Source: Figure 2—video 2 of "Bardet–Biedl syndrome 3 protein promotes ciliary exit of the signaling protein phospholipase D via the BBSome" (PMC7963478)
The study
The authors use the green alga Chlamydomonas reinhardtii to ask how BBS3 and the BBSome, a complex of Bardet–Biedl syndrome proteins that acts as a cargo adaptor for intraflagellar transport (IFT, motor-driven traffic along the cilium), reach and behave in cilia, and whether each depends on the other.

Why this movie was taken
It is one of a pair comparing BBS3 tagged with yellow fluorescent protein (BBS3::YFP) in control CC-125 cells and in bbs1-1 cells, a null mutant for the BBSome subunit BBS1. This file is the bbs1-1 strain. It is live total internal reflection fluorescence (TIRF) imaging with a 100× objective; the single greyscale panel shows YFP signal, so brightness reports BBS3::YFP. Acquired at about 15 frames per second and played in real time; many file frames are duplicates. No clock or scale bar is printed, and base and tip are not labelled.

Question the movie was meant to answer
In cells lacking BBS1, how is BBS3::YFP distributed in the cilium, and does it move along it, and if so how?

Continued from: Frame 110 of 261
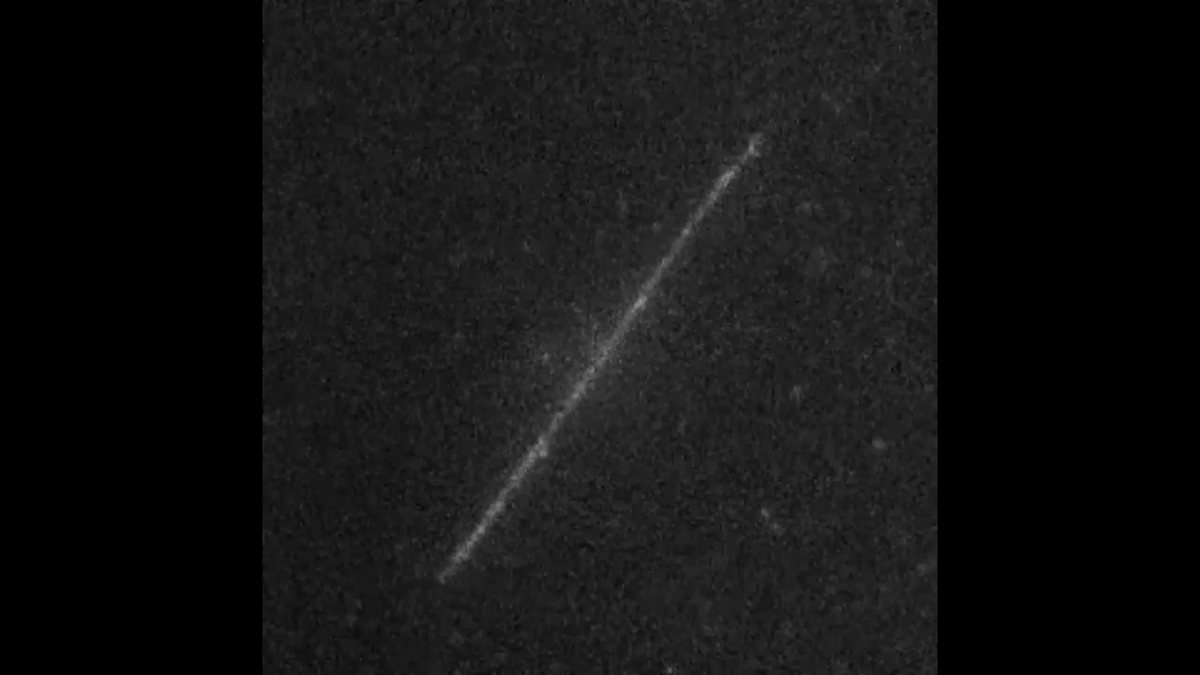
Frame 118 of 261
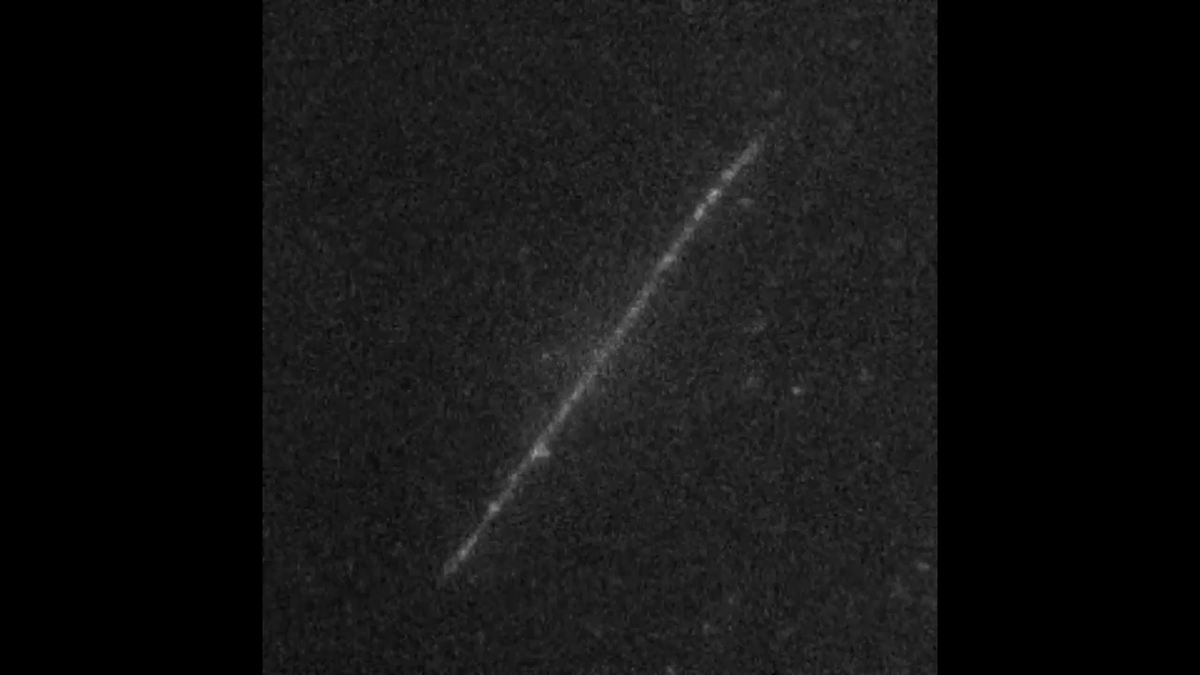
BBS3::YFP keeps mixing through both bbs1-1 cilia, with a few groupings that sharpen or fade in place rather than travel. The midway focus is seen again at its site, within about 0.2 µm along the cilium (arms taken as 20 µm), now bright. Most of its extra light is centred about 0.3 µm to one side of the cilium, so it is mainly something beside it, such as a bound speck or a small membrane protrusion, rather than BBS3 held on the axoneme. Farther out, a second patch recurs at one position and lies on the cilium itself. If this took about 0.27 s, a train at 2–3 µm/s would have covered 0.5–0.8 µm, so this one could be brief retention.

In the opposite arm, a patch near the base fades just as a row of foci appears farther out. Linking it to even the nearest needs a jump of about 2 µm between neighbouring images, far beyond IFT; the outermost was already faintly present there. The tip brightening vanished at once, so BBS3 was not accumulating there.

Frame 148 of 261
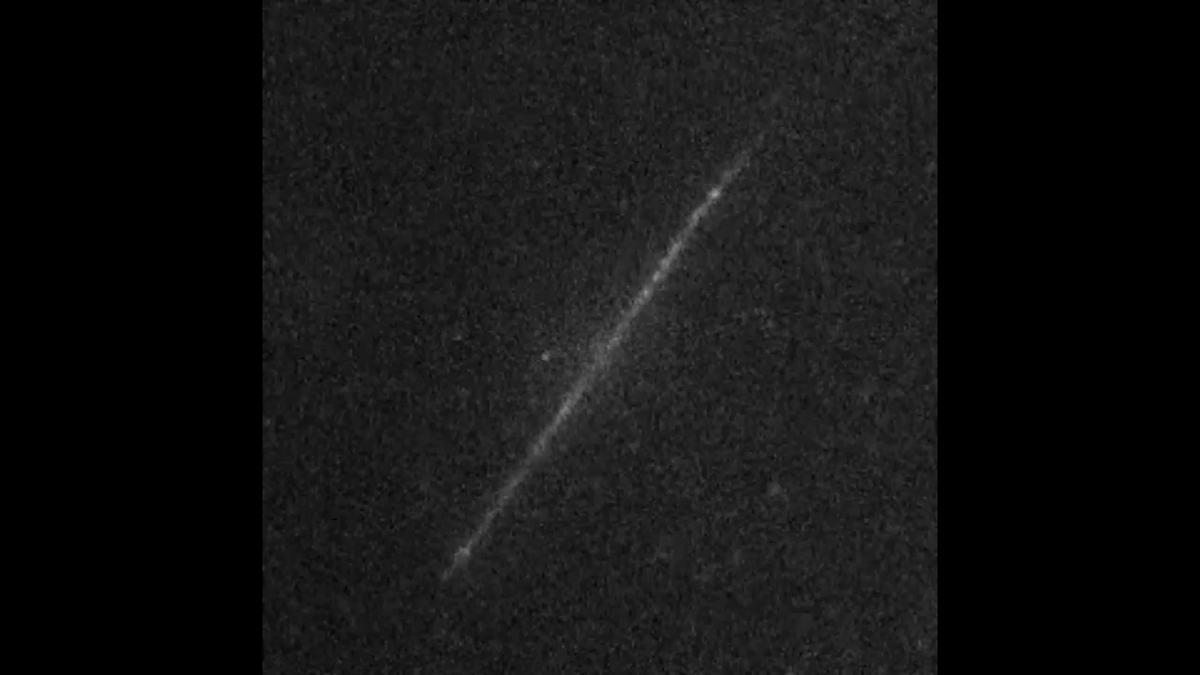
BBS3::YFP keeps mixing along both bbs1-1 cilia, while the bright spot midway along one of them persists for most of the interval and then disappears. This spot is centred about 0.3 µm to one side of the cilium (arms taken as 20 µm), stays within about 0.2 µm along it, and dims to near nothing by the end. If roughly 1 s passed, an IFT train would have moved 2–3 µm, so it is not transport. It is probably a speck bound to the glass or a small protrusion that bleaches, detaches or leaves the TIRF field; it says little about BBS3 binding the axoneme.

In the opposite arm, two neighbouring patches appear to step tipward together by about 0.4–0.5 µm in roughly 0.17 s, close to anterograde IFT speed. The step does not continue: patches then linger near those sites, so chance regrouping fits better than a ride on a train. Farther out, a patch keeps recurring at one position, this time on the cilium itself, where repeated binding or closer contact with the glass is possible. The newly sharpened patch near the other cilium's tip is too brief to count as accumulation.

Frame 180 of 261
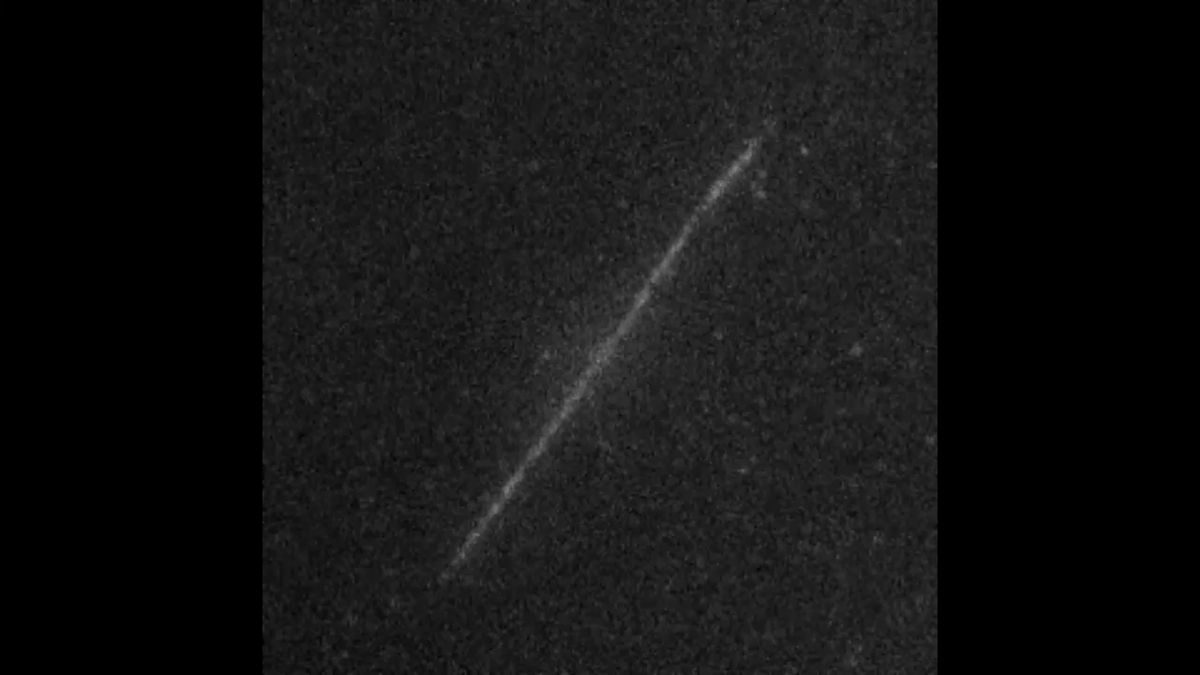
BBS3::YFP stays concentrated at one outer site in the opposite arm, while the pool around it keeps mixing. The patch there is found at the same place, within about 0.3 µm (arms taken as 20 µm), throughout the interval, alternating between compact and spread out. The same place held the strongest focus in the first half second and has been marked on and off since, so it is a standing feature rather than a new hold. If roughly 1 s passed, a train at 2–3 µm/s would have moved 2–3 µm, so this is probably a site where BBS3 molecules repeatedly bind and exchange, or a stretch held closer to the glass.

Nearer the base of this arm, foci appear and dissolve without a steady path, and the earlier tipward step has no continuation.

In the other cilium, the bump beside the midway site is gone and only a weak patch recurs on the line. The patch near its tip lasts through about the first 0.4 s, then fades, so BBS3 still does not accumulate there. The final brightening toward the opposite tip is too recent to interpret. Specks that persist on the glass beside that arm show that not every stationary spot must be ciliary.

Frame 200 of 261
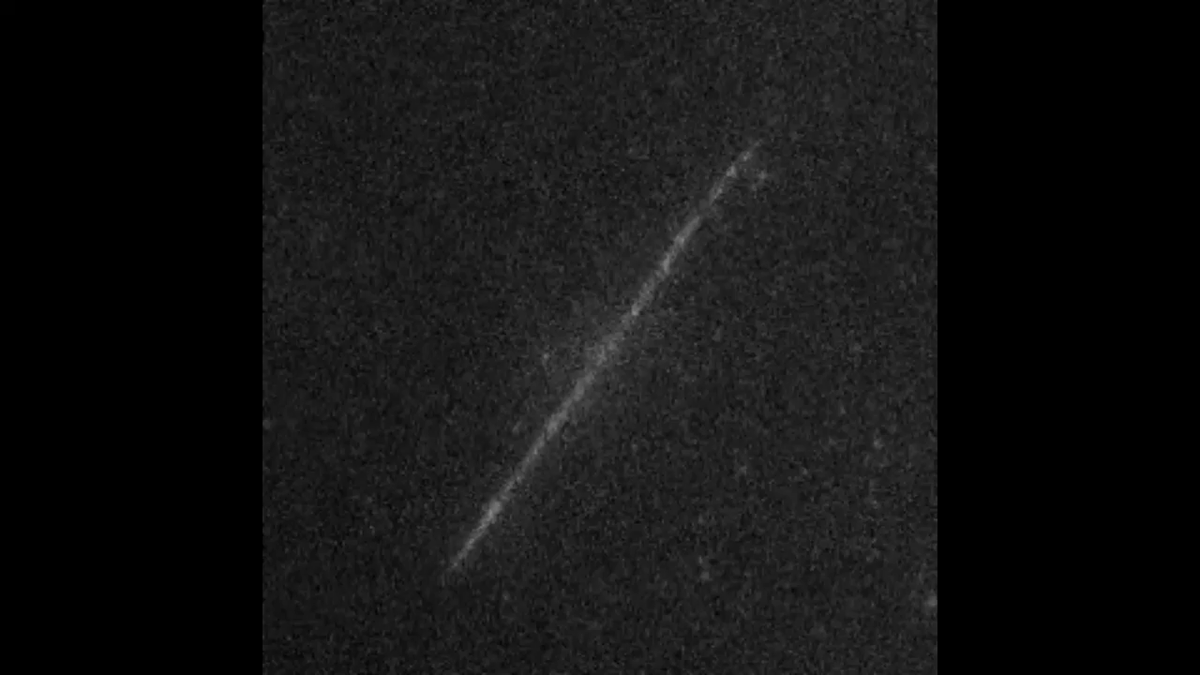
BBS3::YFP keeps mixing along both bbs1-1 cilia, but its brighter groupings return to the same few sites instead of travelling. In the opposite arm, the long-held outer site remains brighter than its surroundings through nearly the whole interval. About 3 µm closer to the base (arms taken as 20 µm), another patch stays within about 0.2 µm for most of it, blurs into the line once, then reappears. A third, still nearer the base, recurs within about 0.4 µm. If roughly 0.7 s passed, an IFT train would have moved 1.3–2 µm, so local binding with exchange, or stretches closer to the glass, fits better.

As the second patch blurs, a row of foci appears farther out. Linking it to even the nearest needs a jump of about 1.4 µm in roughly 0.13 s, too fast for IFT, and patches had shown near some of those positions earlier in this interval. They are probably regroupings of diffusing BBS3.

The brightening toward this arm's tip flickers and fades, so BBS3 did not accumulate there. In the other cilium, an outer patch also recurs in place.

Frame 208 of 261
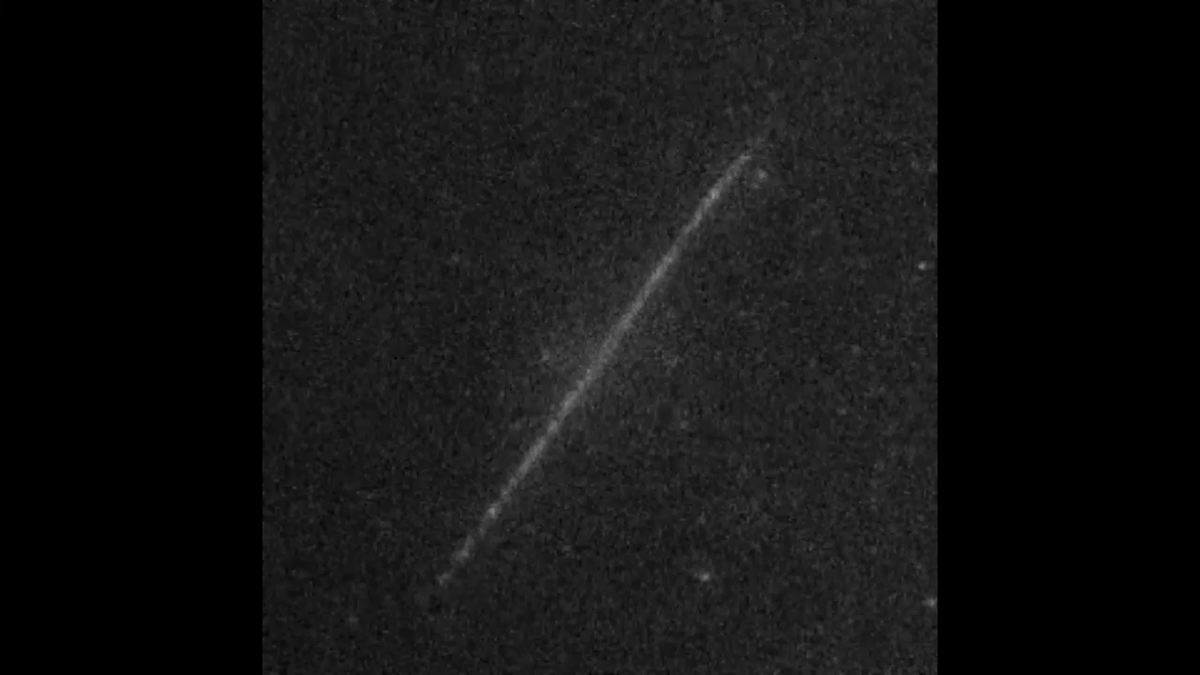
BBS3::YFP in the bbs1-1 cilia keeps exchanging quickly along both arms, and its recurring patches again stay at fixed sites. In the opposite arm, the foci nearer the base mostly smooth into the line; the innermost reappears once, within about 0.3 µm (arms taken as 20 µm), then fades. Farther out, a patch returns repeatedly within about 0.4 µm. It briefly has an inner neighbour about 1 µm away, which could be misread as stepping tipward, but both are present together and then only the outer one remains.

In the other cilium, the outer patch weakens and then returns within about 0.1 µm. If roughly 0.27 s passed, a train at 2–3 µm/s would have moved 0.5–0.8 µm, so local binding with exchange, or closer contact with the glass, fits better than transport. That cilium's tip region has just broken into faint dots, too briefly to show either loss or accumulation of BBS3.

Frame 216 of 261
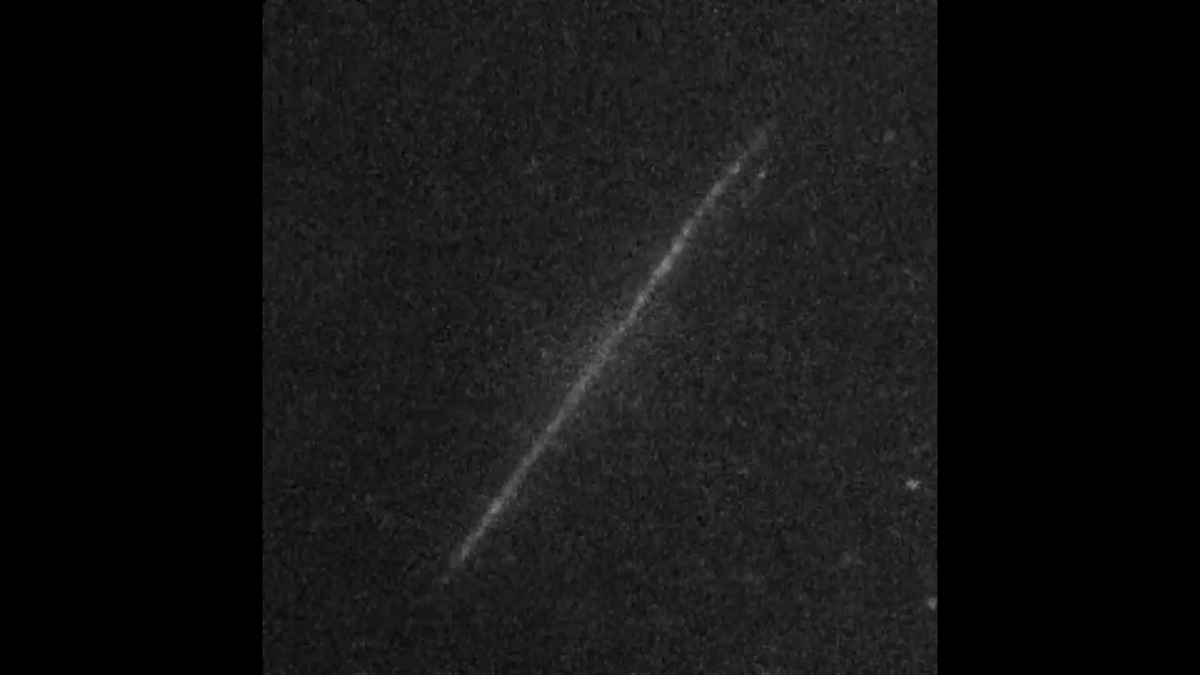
BBS3::YFP refills the tip region of one bbs1-1 cilium where the signal had broken into dots: the line there is nearly continuous by the next distinct image and stays so for about 0.2 s. In the last image its outermost half micrometre has dimmed again. A small mobile pool could fluctuate like this, as could noise in such dim signal or a tip that shifts slightly within the TIRF field.

Just inside that tip, the outer patch keeps its site within about 0.2 µm (arms taken as 20 µm) while its brightness varies. If roughly 0.27 s passed, IFT at 2–3 µm/s would have carried it 0.5–0.8 µm, so local retention with exchange, or closer contact with the glass, still fits better. Nearer this cilium's base, a focus seems to jump about 1 µm tipward between neighbouring images, too fast for IFT, and then signal is back near the first site, suggesting separate clusters.

In the opposite arm, a patch fluctuates within about 0.4 µm and ends compact, again without a directed run.

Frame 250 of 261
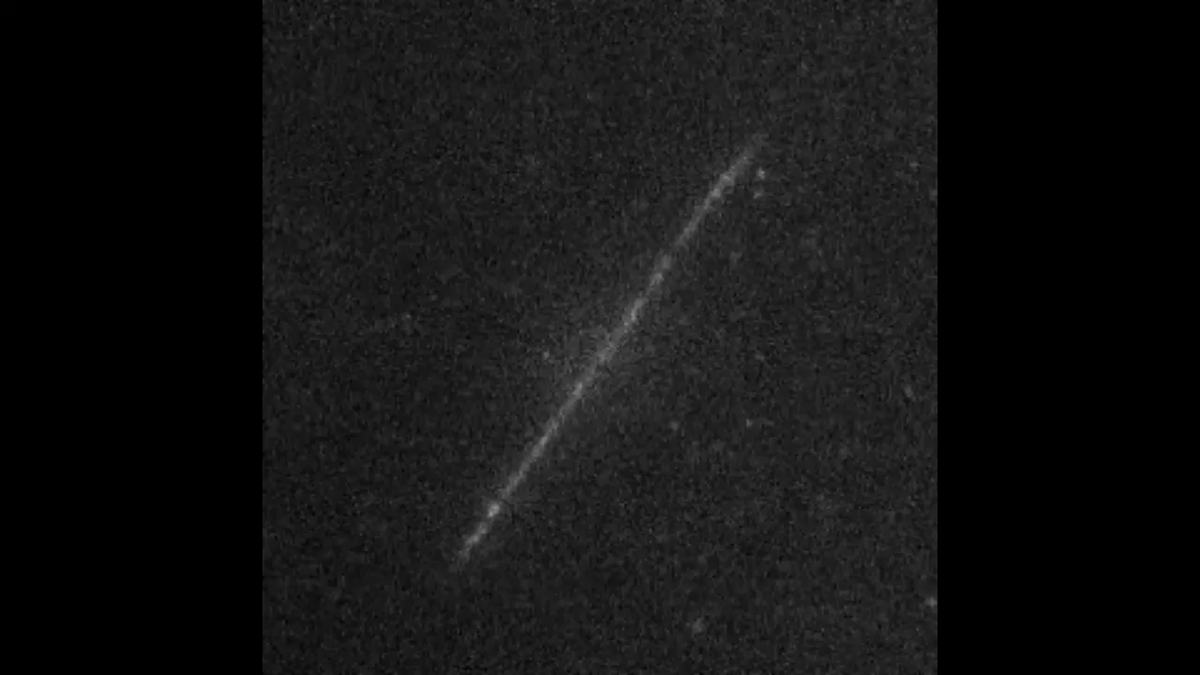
BBS3::YFP signal stays withdrawn from one bbs1-1 ciliary tip for most of this interval, the most sustained change so far. The line ends about 0.5–0.7 µm short of its usual end (arms taken as 20 µm), and the outermost micrometre is roughly half as bright relative to the rest, for about 1 s. Bright sites farther in do not shift, so the cilium did not slide. The tip has probably lifted slightly from the glass or bent; local loss of BBS3 would look the same.

Elsewhere the pool keeps mixing among standing bright sites. In the opposite arm, the compact patch from the last note fades as a focus appears about 2 µm farther out. This could pass for tipward transport, but it needs roughly 10 µm/s. The inner patch then returns within about 0.2 µm of its site, and the exchange partly repeats. A third patch, nearer the base, also recurs.

In the cilium with the withdrawn tip, the outer patch stays within about 0.2 µm through most of roughly 1.1 s, blurs late, and ends compact at the same site. IFT at 2–3 µm/s would have carried it 2–3 µm. Local retention with exchange, or closer contact with the glass, is likely. Dim or rare transport cannot be excluded.

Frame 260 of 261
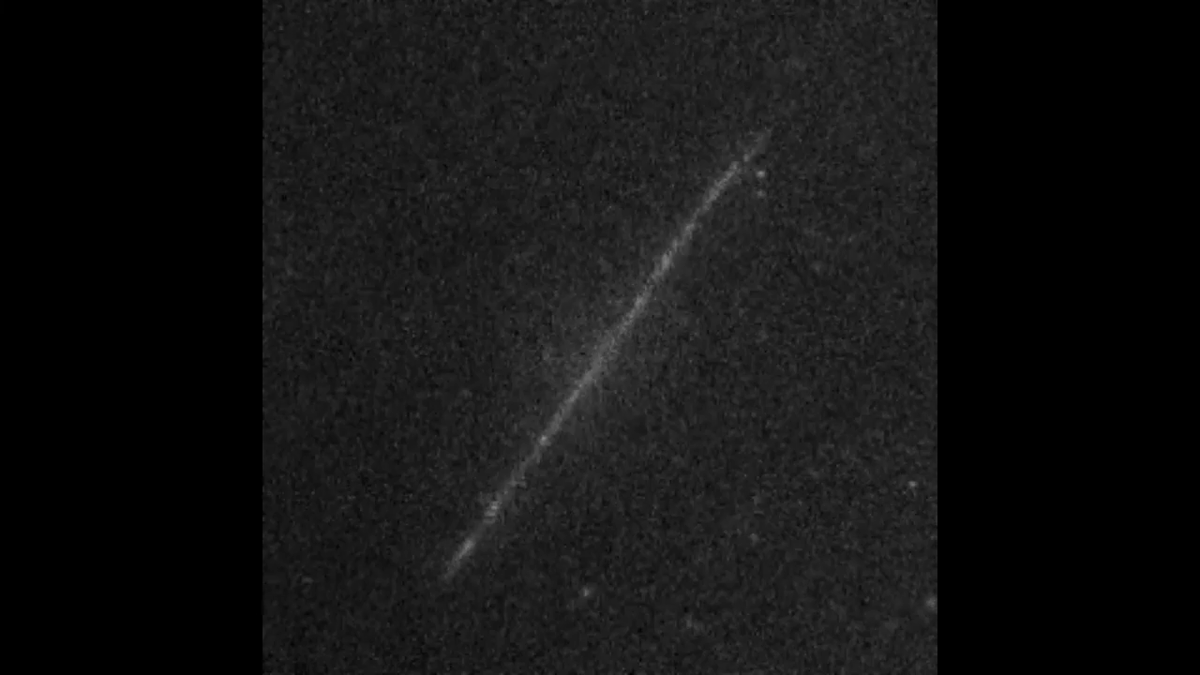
BBS3::YFP ends the movie as it began in these bbs1-1 cilia: a mixing pool along both arms, with brighter groupings recurring at a few sites. In the opposite arm, a patch keeps returning within about 0.6 µm (arms taken as 20 µm). Two foci farther out appear together, with no track leading to them. In the other cilium, the outer patch fades, then recurs within about 0.2 µm, whereas IFT would have moved about 0.7–1 µm in roughly 0.33 s.

Signal has returned to that cilium's tip, reaching about 0.5–0.8 µm farther than at the start of this interval and undoing the withdrawal. Ciliary growth is far too slow for this, so the tip has probably settled back toward the glass, or mobile BBS3 has refilled a dim tip.

Overall, BBS3 spreads through the cilium without BBS1, and its motion fits mainly diffusion over a few standing bright sites. No convincing IFT run appears, although rare or dim transport could be hidden.

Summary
BBS3::YFP, an Arf-like GTPase that works with the BBSome, occupied what are probably two bbs1-1 cilia stretched in opposite directions on the glass. If file frames last about 1/30 s, the movie covers roughly 8.7 s and holds about 131 distinct images. From frame 1 (0 s) to frame 260 (about 8.6 s) BBS3 filled both cilia as a nearly continuous line, with no lasting build-up at the presumed bases or tips. The line dimmed by about a quarter, probably through bleaching.

Two things overlay this pool. Small groupings formed and dissolved within one to three images (0.07–0.2 s), as expected if BBS3 diffuses rapidly, although noise contributes much of this. About a dozen positions stayed brighter than their surroundings throughout: the brightness pattern in the first, middle and last third of the movie is nearly the same. Most of the foci that seemed to be held were these standing sites lighting up again. The bright spot midway along one cilium is different: it contains a stationary speck or protrusion centred about 0.3 µm to one side (arms taken as 20 µm), most conspicuous at about 3.5–4.8 s and gone after about 5 s. One tip lost about half its signal from about 7.2 to 8.3 s, then regained it.

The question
Distribution is clear: BBS3 enters cilia and spreads along them without BBS1 (frames 1, 24, 110, 200 and 260). Movement fits diffusion rather than IFT. No moving line stands clearly above chance fluctuation, whereas the companion BBS5::YFP movie shows obvious steady tracks running from base to tip. A train that added about 40% to the line's brightness along a steady anterograde path would have been seen here; one adding about 20% would usually have been missed. The best candidate is a faint baseward streak in one cilium (frames 64–92, about 4 µm/s), slightly faster than the 2.9–3.3 µm/s reported for retrograde IFT in this alga (PMC5703605) and only marginally above chance. The apparent steps in frames 36–52 and 118–148 are better explained by switching between standing sites or by regrouping. The companion CC-125 BBS3::YFP movie looks alike: a continuous line, standing bright sites and no clear tracks. These two movies therefore show no obvious effect of losing BBS1 on how BBS3 spreads or moves, although they compare very few cells. Single-molecule tracking or photobleaching would be needed to measure the diffusion itself.

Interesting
1. BBS3 is brighter at the same places for the whole movie, for example an outer site in one cilium (frames 8, 76, 148 and 176) and one in the other (frames 1, 200 and 222). CC-125 cilia have such sites too, so they do not arise from losing BBS1. They may be binding sites at membrane or axoneme, or stretches closer to the glass. Confidence is high that they are stationary, low as to cause. Co-imaging a membrane dye or freely diffusing protein, and photobleaching single sites, would separate these.

2. BBS3 spreads evenly without tip build-up, so its entry and exit may be balanced without an intact BBSome. In the bovine complex, the ARL6/BBS3 binding site is formed by BBS1 and BBS7 (PMC7018513), so ciliary BBS3 in this mutant is probably not riding as part of an ordinary BBSome. Confidence is low from such a short record. Bleaching a whole cilium would measure exchange with the cell body, and repeating this with IFT blocked would test its dependence on motors.

3. Signal withdraws from one tip by about 0.5–0.7 µm for about 1 s (frames 216–250) and returns by frame 260, while sites farther in do not shift. The tip probably lifted within the TIRF field, but BBS3 leaving and refilling it would look the same. A second-colour axonemal marker would decide.

